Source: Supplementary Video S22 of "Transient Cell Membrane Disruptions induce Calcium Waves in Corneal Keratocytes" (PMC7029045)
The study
The authors use a multiphoton laser to make a small, transient plasma membrane disruption in one cultured human or mouse corneal stromal cell, or in one keratocyte in human corneal tissue. They record calcium in the field of view and test different media and inhibitors.

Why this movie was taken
It is the BCTC condition in a set comparing inhibitors with untreated cells in DMEM. Primary mouse corneal stromal cells (from C57BL/6 mice, passages 3–6) are in DMEM with BCTC, an antagonist of the TRPV1 and TRPM8 channels (10 µM, added 1 h before). Green is the calcium dye Cal-520-AM, brighter when calcium rises. The red circle marks the laser target on the source cell; the methods give a 9 µm wide target, hit with a single 820 nm pulse. Single panel, 20x objective; 50 scans at 1 per second (about 50 s). No scale bar or clock is printed, and the exact frame of the pulse is not stated.

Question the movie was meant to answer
With BCTC present, does calcium change in the targeted cell or in other cells after the laser pulse, and if so, when and where?

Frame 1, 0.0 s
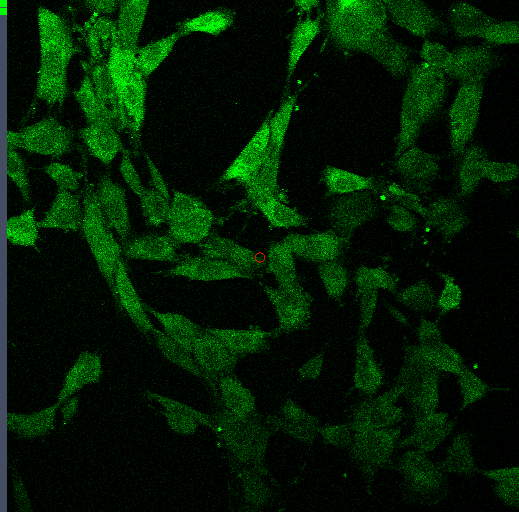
These cultured mouse stromal cells, the fibroblast-like descendants of corneal keratocytes, form a loose network of spindle-shaped and polygonal bodies, some overlapping or touching through tapered processes and others separated by bare gaps. Resting cells generally hold cytosolic calcium near 100 nM against millimolar calcium in a medium such as DMEM, using pumps, exchangers and ER stores. A membrane tear lets calcium rush in down that gradient, which normally helps trigger resealing. In other cell types, wounded cells can also alert neighbours through released ATP acting on purinergic receptors, or through gap junctions. TRPV1 and TRPM8 are calcium-permeable cation channels that could add to entry in the wounded cell or its neighbours; BCTC should block them, while leaving entry through the tear itself and store release possible.

The culture appears to be at rest, with Cal-520 signal modest and fairly even within most cells, including the source cell, whose tapered tip lies at the target, a narrow gap from the next cell. No cell-wide flare marks a wound there, so the pulse has probably not yet acted. Several cells toward the upper left and upper centre are brighter, but with a single-wavelength dye this could reflect loading or cell thickness as much as higher calcium, so each cell's later change matters more than its starting brightness.

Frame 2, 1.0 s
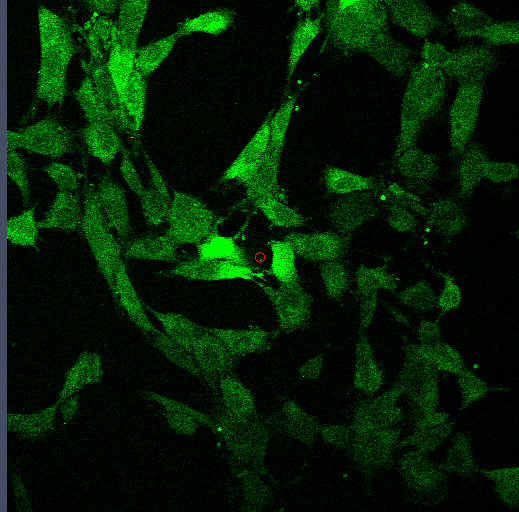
The laser has now wounded the source cell, and calcium has risen there despite BCTC, so this first response does not need TRPV1 or TRPM8 if the block is complete. Its Cal-520 signal has jumped to saturation in the cell body, while the tapered tip at the target has gone dark. Calcium probably poured in through the tear, perhaps with store release, while the tip lost dye, was destroyed or retracted.

The source cell is not alone. The spindle cell just below is bright at its target-facing end and fades to near its resting level at the far end, so its calcium rise seems to begin nearest the wound. The cell across the narrow gap has brightened too. Thin processes around the wound, barely visible at rest, also light up, including strands that run from the spindle cell's tip toward the cell across the gap. Released ATP could diffuse that far within a second, and in wounded MDCK cultures ATP does carry the calcium signal to neighbours (PMC5769656). Leakage from collateral membrane damage is also possible, and the strands could allow gap-junction contact that the gap between cell bodies seems to rule out. More distant cells show no clear rise yet.

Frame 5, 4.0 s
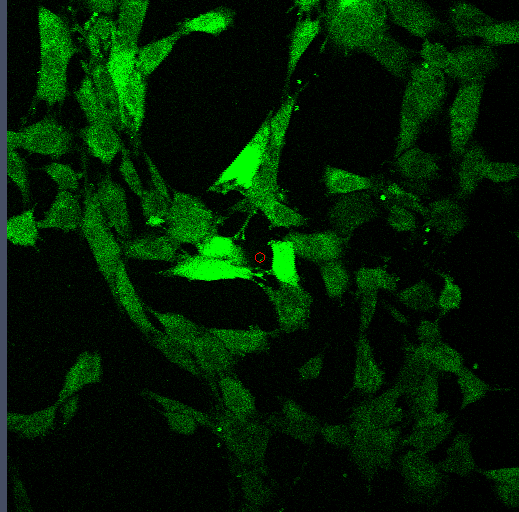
Calcium is now spreading to cells beyond the wound's immediate neighbours, so BCTC has not stopped intercellular signalling. In the spindle cell below the source, the Cal-520 rise advances from the wound-facing end through most of the body within about 3 s. That suggests a regenerative wave, probably IP3-driven store release, though calcium entering at one end could contribute. The cell across the gap has also climbed to saturation.

A triangular cell farther above the target responds later, brightening first at its lower edge at 3 s and through most of its body by 4 s. This delay favours a diffusing signal such as ATP over direct laser damage. A small patch at the lower end of a cell up and to the left of the source cell also switches on abruptly, nearly doubling its signal between 3 and 4 s.

The large polygonal cell next to the source body remains near rest, as does the triangular cell's overlapping partner, so position alone does not predict response; receptor levels or sensitivity may differ. The source cell stays high, showing no clear recovery yet.

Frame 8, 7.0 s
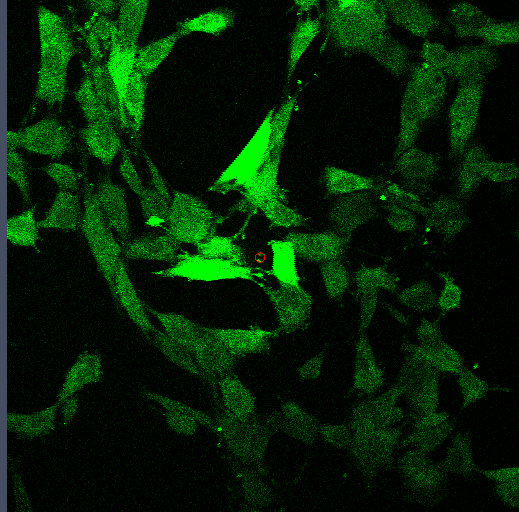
Source and neighbour cells now follow different courses: calcium signal is falling in the wounded cell while the outward response continues under BCTC. The source body drops below saturation and becomes patchy from 5 to 7 s. This could mean resealing followed by pumping and store reuptake, but dye leaking through an unsealed tear would look the same.

The spindle cell and the cell across the gap stay saturated. In the spindle cell the rise has reached the far tip, and in the triangular cell it now fills the upper tip, supporting a wave that travels through each cell.

The triangular cell's overlapping partner, quiet at 4 s, is now brightening around its lower middle, so it was delayed rather than unresponsive. Diffusing ATP or gap-junction transfer from the triangular cell could explain this. A modest rise also appears in a cell below the bare gap. The large polygonal cell still shows no clear response, and the small cell end up and to the left stays bright without spreading.

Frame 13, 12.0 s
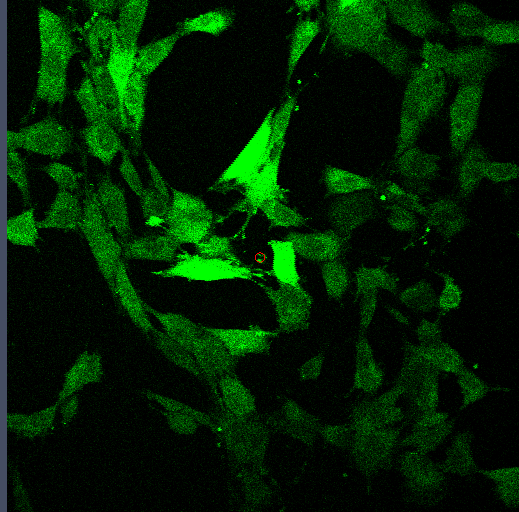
The source cell is losing its wounded end while calcium signalling keeps moving outward. From about 8 s the signal between the target and the cell body disappears to background, and the bright edge of the source cell pulls back from the wound by roughly two target widths, leaving a compact, dimming body. Retraction of the torn end or dye loss through an open tear would both look like this.

The large polygonal cell beside the source brightens gradually between 7 and 12 s, most strongly in its upper and lower parts, so it was delayed rather than unresponsive. Because it lies against the source cell, this lag argues against strong gap-junction coupling there and fits low sensitivity to a diffusing signal such as ATP, though weak coupling remains possible. The cell below the bare gap reaches nearly twice its resting signal, and the cell below its cluster, still farther from the wound, starts a weak rise. That order fits a signal weakening as it spreads or being relayed from cell to cell.

In the triangular cell's partner, the rise strengthens through the lower middle while its upper process stays at rest. The spindle, across-gap and triangular cells stay saturated, suggesting sustained release or entry that does not need TRPV1 or TRPM8 if BCTC's block is complete. One bright cell far to the upper left has crept up by about a sixth since the start; with no clear onset, this may be unrelated drift. Other distant cells show no clear change.

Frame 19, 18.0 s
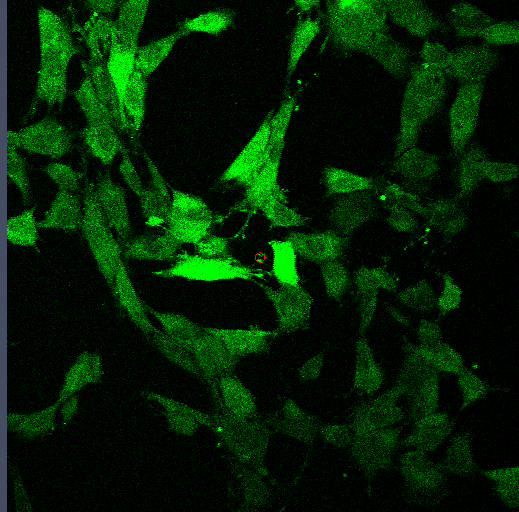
Calcium is starting to recover in several outer responders while the cells nearest the wound stay high. The triangular cell drops out of saturation from about 15 s and is clearly dimmer and grainy by 18 s, with its partner's lower middle fading alongside it. The cell below the bare gap has also given back about half its rise. Resting cells do not dim in parallel, so bleaching is an unlikely cause; pumps and exchangers are probably now outpacing release and entry.

The response is still moving outward weakly. The cell below the bare-gap cluster, more than ten target widths from the wound, peaks at about 16 to 18 s, some 25% above its level in the first seconds, while a cell lying between it and the bare-gap cell brightens slightly. A thinning cloud of ATP or a weak relay from the bare-gap cell would explain this late, small response.

The spindle and across-gap cells responded first yet remain largely saturated. A stronger dose of a diffusing signal could prolong their response, as could collateral membrane damage, but distance is not the whole rule: the small patch up and to the left, as far away as the bare-gap cell, also stays bright. The large polygonal cell climbs to its peak, brightest toward its upper and lower parts, so its slow response overlaps its neighbours' recovery. The source body stays dim and patchy.

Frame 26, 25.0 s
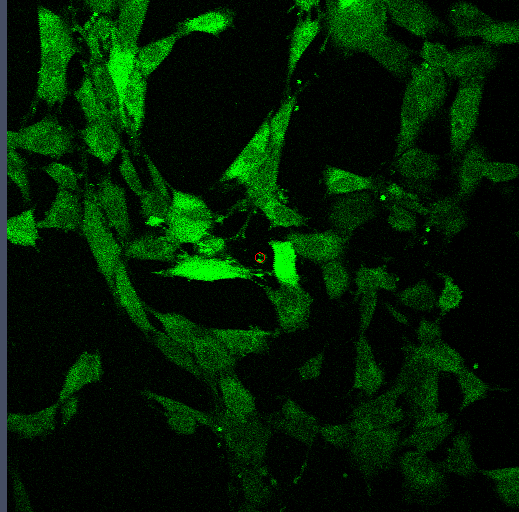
The triangular cell and its partner have now finished recovering. By 25 s both are close to the Cal-520 level they had before the wound, about 10 s after the triangular cell left saturation. The triangular cell's lower corner is again its brightest region, as it was at rest, so that corner probably reflects cell thickness or dye loading rather than lingering calcium. The cell below the bare gap is nearly back to rest and the weak responder beyond it is settling too. Pumps and exchangers have probably cleared these cells as the stimulus weakened or receptors desensitised.

Nearer the wound, clearance is only beginning. The spindle cell's ends and upper fringe become thinner and grainier while its centre stays saturated, and the across-gap cell loses its first few saturated areas. Thin processes have more membrane for their volume, so they may clear calcium sooner.

The large polygonal cell has stopped climbing and holds near its peak, still brightest above and below its middle. The source body stays small, dim and rounded, perhaps from contraction or injury; its dimness alone does not show resealing. No new cell responds, so under BCTC the spread appears to have stopped.

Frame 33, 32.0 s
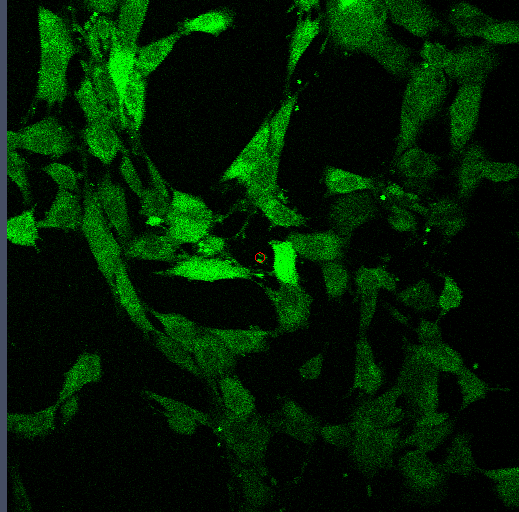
The spindle cell, one of the first two neighbours to respond, is now clearly recovering, so calcium clearance has reached the cells closest to the wound. Its Cal-520 signal falls gradually from saturation, and the graininess once limited to its ends and upper fringe extends into the body while the outline hardly changes. This favours falling calcium over retraction, although slow dye leakage from a damaged membrane remains possible. Pumps and exchangers are probably overtaking a waning stimulus.

The across-gap cell declines more slowly and remains mostly saturated. These two cells responded almost together yet recover at different rates, so distance alone does not set response duration; collateral injury, receptor sensitivity or clearance capacity may differ, and dye loading affects how long saturation hides a decline.

The large polygonal cell has left its plateau and dims modestly, so the slowest near neighbour to respond has also begun to clear calcium. The triangular cell stays at its resting level, and the weak responder below the bare-gap cluster has returned to its own. The source body stays dim and no new cells respond, so signalling under BCTC remains local.

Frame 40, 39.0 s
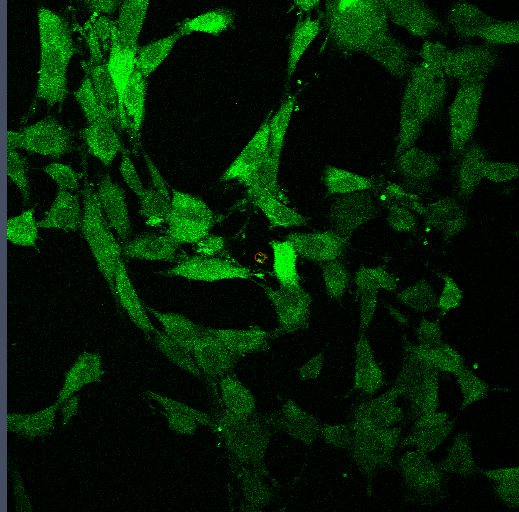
Calcium clearance now involves every cell that is still raised. The spindle cell falls furthest: its body, still near saturation at 32 s, becomes grainy throughout by 39 s while its outline holds, continuing a slow decline rather than a sudden drop. The large polygonal cell keeps dimming modestly. The small patch up and to the left of the source, bright since the first seconds, also fades, never having visibly spread its rise into the rest of its cell; a local response or a poorly connected, damaged process could explain that.

The across-gap cell stays the most saturated, though only about half of its area is now at the ceiling, so its decline is under way. Pumps and exchangers are probably restoring calcium as the stimulus wanes. Distant cells show no comparable fall and no new responses, so bleaching is an unlikely cause and signalling under BCTC remains local.

The source body, which had dimmed little since about 20 s, starts to fade faster from about 35 s. Renewed dye loss or a late phase of calcium clearance could cause this, so resealing remains unresolved.

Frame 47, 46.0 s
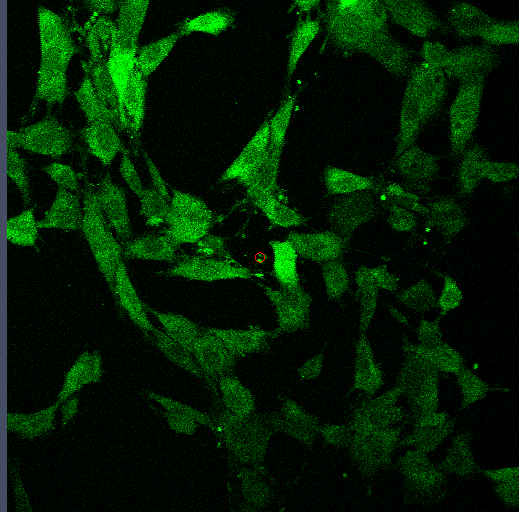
The source cell fades through its fastest late decline, and its remaining body approaches the Cal-520 level it had before the wound, leaving bright specks behind. Because this cell was dim at rest, reaching the level of faint neighbours does not by itself show dye loss; recovered calcium would look the same. Its emptied front, shrunken body and specks still point to injury. The specks could be dye held in organelles or vesicles, or calcium-loaded mitochondria. A tear that never resealed, continued calcium clearance or thinning of the cell could each contribute.

The neighbours are recovering at different rates. The spindle cell dims substantially and its far end is close to rest, while its wound-facing end remains raised, which could reflect longer exposure to the signal or damage at that end. The across-gap cell, still the brightest near the wound, turns grainier throughout, so its decline is now clear. The large polygonal cell dims slowly and stays raised. The triangular cell, already at rest, does not change.

No new cell clearly responds. With BCTC present, the wound therefore produced a local, multicellular calcium response that began within about a second and is still incompletely resolved in the cells nearest the wound.

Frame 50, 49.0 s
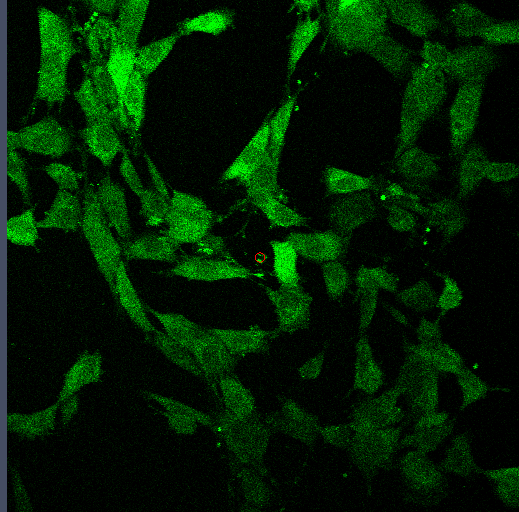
The system barely changes over these last 3 s, so the recovery has slowed to a tail without returning every cell to rest. The across-gap cell remains the brightest of the wound's neighbours, at more than twice its resting signal. The spindle cell's middle and wound-facing end and the large polygonal cell stay modestly raised, while the triangular cell, its partner and the cell below the bare gap are at or near their resting levels. Small brightness shifts also occur in cells that never responded, so such shifts near the wound are not good evidence of further calcium clearance. Residual entry or store release probably still opposes the pumps and exchangers in the cells that remain raised.

The source body stays faint around the same fixed bright specks, only slightly above its level before the wound. This fits calcium recovery, cytosolic dye loss with some dye kept in organelles, or both, so neither resealing nor the cell's survival is shown.

No second wave or new distant responder appears. The recording therefore ends with calcium signalling that BCTC did not abolish: fast in the source and nearest cells, delayed and weaker in several others, and confined to the wound's wider neighbourhood.

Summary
Tearing a stromal cell's membrane lets calcium in, and signals from the wounded cell can then raise calcium in its neighbours. At 0 s the culture appeared at rest. By 1 s, with BCTC present, the source cell's Cal-520 signal had saturated while its targeted tip went dark. The spindle cell below it and the cell across the gap also rose, and by 4 s the spindle cell's rise had travelled away from the wound. A triangular cell farther off joined at 3–4 s and its partner by 7 s. The cell below the bare gap rose from about 5 s to nearly twice its resting signal at 11–12 s, and a cell beyond it responded weakly, peaking at 16–18 s. The large polygonal cell climbed slowly to a plateau at about 18–25 s.

The source cell dimmed from 5 s and its wounded end emptied by 12 s, through retraction, dye loss or both, with calcium clearance also possible. The triangular cell, its partner and the cell below the gap were near rest by 25 s. The spindle cell declined from about 25 s and the across-gap cell more slowly, probably as pumps and exchangers overtook a waning stimulus. At 49 s the across-gap, spindle and polygonal cells remained raised. Most distant cells never clearly responded.

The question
Yes: calcium rose in both the targeted cell and other cells with BCTC present. Comparing 0 s with 1 s shows the source cell and two nearest neighbours responding; 4 and 7 s show delayed recruitment, 12 and 18 s the late polygonal cell and the weak, farther response below the bare gap, and 25–49 s staggered, incomplete recovery. The movie answers whether, when and where clearly for this one wound, within its 1 s sampling and with saturation hiding peak size. It only partly addresses TRPV1 and TRPM8. In human keratocytes, 20 µM BCTC blocked menthol-evoked calcium entry (PMC6262029), but the block here, at 10 µM, was not tested. The paper's single untreated mouse movie shows a comparable early response with a few isolated cells responding somewhat farther out. One wound each, in cultures of different layout, cannot show whether BCTC reduced the spread.

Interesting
Cells touching a responder did not reliably share its response. The polygonal cell beside the source lagged by many seconds, and cells abutting the saturated across-gap cell stayed near rest at 7 and 18 s. This suggests weak gap-junction coupling and uneven sensitivity to a diffusing signal such as ATP, which carries wound signals between MDCK cells (PMC5769656). Thin strands that lit up around the wound could still make selective contacts. Confidence is moderate; test with apyrase, purinergic antagonists, gap-junction blockers and dye-transfer assays.

The spindle cell's rise began at its wound-facing end and crossed the cell in about 3 s, and its far end recovered more fully than the wound-facing end. The direction is clear, but the mechanism is not: store release could regenerate the wave, or calcium could enter through collateral damage. Thapsigargin, calcium-free medium and a membrane-impermeant dye, with faster imaging, would separate these.

The source cell's front emptied to background by 12 s, and its shrunken body, with bright specks, faded by 49 s to near its own level before the wound. Cytosolic dye may have leaked while organelles kept some, but calcium recovery in the remaining body would look alike. The source cell in the untreated mouse movie also emptied and left bright specks, so this injury pattern does not require BCTC. Confidence is low to moderate; a calcium-insensitive cytosolic dye, a mitochondrial marker, propidium iodide entry and longer imaging would test leakage, resealing and survival.

